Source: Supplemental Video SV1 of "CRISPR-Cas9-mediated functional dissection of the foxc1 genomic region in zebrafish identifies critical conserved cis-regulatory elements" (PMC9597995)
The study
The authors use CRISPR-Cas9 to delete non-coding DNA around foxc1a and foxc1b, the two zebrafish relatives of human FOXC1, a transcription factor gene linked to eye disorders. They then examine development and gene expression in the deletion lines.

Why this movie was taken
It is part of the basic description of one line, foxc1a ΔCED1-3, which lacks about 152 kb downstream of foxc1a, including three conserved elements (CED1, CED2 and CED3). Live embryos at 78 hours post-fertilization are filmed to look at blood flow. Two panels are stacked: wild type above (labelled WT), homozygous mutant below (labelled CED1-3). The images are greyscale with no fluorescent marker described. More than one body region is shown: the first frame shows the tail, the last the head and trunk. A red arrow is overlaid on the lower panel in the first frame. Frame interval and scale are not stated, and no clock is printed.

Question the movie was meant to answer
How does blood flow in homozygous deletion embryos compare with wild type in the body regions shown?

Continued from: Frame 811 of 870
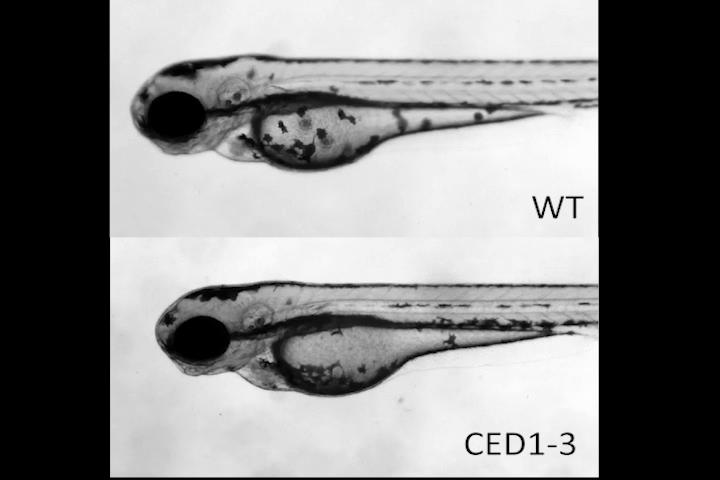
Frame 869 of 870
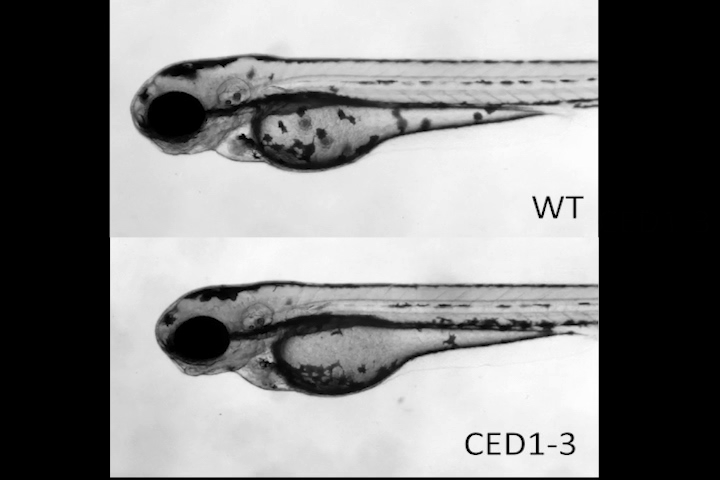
Both hearts are still cycling at the end. The wild-type grey patch looks small and pale early in the interval, then rounder and darker, while the melanophores beside it hold still; it repeats about every 11 frames. The mutant's grey mass changes shade less in places but still moves throughout its outline, about every 12 frames. Its sac stays modest, and its yolk, ear and trunk are unchanged, so the embryo ends the movie without gross oedema or visible tissue decline. Trunk blood also keeps moving in both fish.

Together, the two body regions show a mutant whose heart beats at a near-normal rate and drives blood around a complete loop, but whose tail blood is slow and densely crowded, especially in the caudal vein region. That pattern favours reduced output per beat, greater resistance or widened tail vessels over a failing rhythm. Enlarged haematopoietic tissue may add to the dark band but cannot account for the slow movement of its grain.

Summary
The heart drives blood tailward through the dorsal aorta, and the caudal vein returns it through a plexus surrounded by blood-forming tissue. In the tail view (frames 1–441), both embryos circulated blood around this loop. Wild-type red cells were sparse and fast, leaving the vein region pale. The mutant's were crowded and slow, and filled its caudal vein region from behind the vent to short of the tail tip. Near the tail end, wild-type aortic blood advanced about two muscle segments per heartbeat and the mutant's about half a segment; venous grain near the arrow moved no more than about a quarter of a segment. The dark band stayed steady because its cells were replaced as they drained. Muscle segments and notochord looked intact in both fish.

The dish was then moved (from about frame 445, settling by about 550) to show the head and trunk. Both hearts beat regularly, about every 11–12 frames in the wild type and every 12–13 in the mutant. Blood moved in the trunk aorta and posterior cardinal vein of both. To the end (frame 869), the mutant kept a modest pericardial sac and a normal-looking head, eye and yolk.

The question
The movie answers this for this pair of embryos. In the tail (frames 1–441), the mutant's blood flows in the normal directions and in pulses, but several times more slowly than the wild type's, and it is densely crowded in the venous region. It is slowed and congested, not arrested. In the head and trunk (after about frame 550), the mutant heart beats at a near-normal rate and trunk blood flows in both fish; cells pass too fast there, and pigment and focus interfere too much, to establish a speed difference. The cause is not shown: less blood ejected per beat, greater resistance, widened channels or denser blood could each contribute. Real rates cannot be given because the frame interval is not stated.

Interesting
1. The mutant's heart rate is almost normal although its distal tail flow is several-fold slower. This points to stroke volume, vessel resistance or vessel width rather than rhythm. I am confident of both observations in this pair, but not of the cause. High-speed heart imaging with labelled vessels and red cells would separate these.

2. The mutant still circulates blood without gross pericardial oedema at 78 hours. Embryos lacking foxc1a itself lose flow from 72 hours, and most develop oedema [PMC7912076]. The deletion may therefore reduce foxc1a activity only partly, or only in some tissues; that is a guess. Comparing flow and foxc1a expression in both lines side by side would test it.

3. The mutant's melanophores are thicker and clumped above the yolk extension and sparse on the yolk's mid-flank, where the wild type has scattered cells (frames 487–869). Melanophores come from neural crest, so the deletion might alter their migration or survival. I am confident of the difference in this pair, but not of its cause. Scoring many genotyped siblings and labelling crest cells would test it.

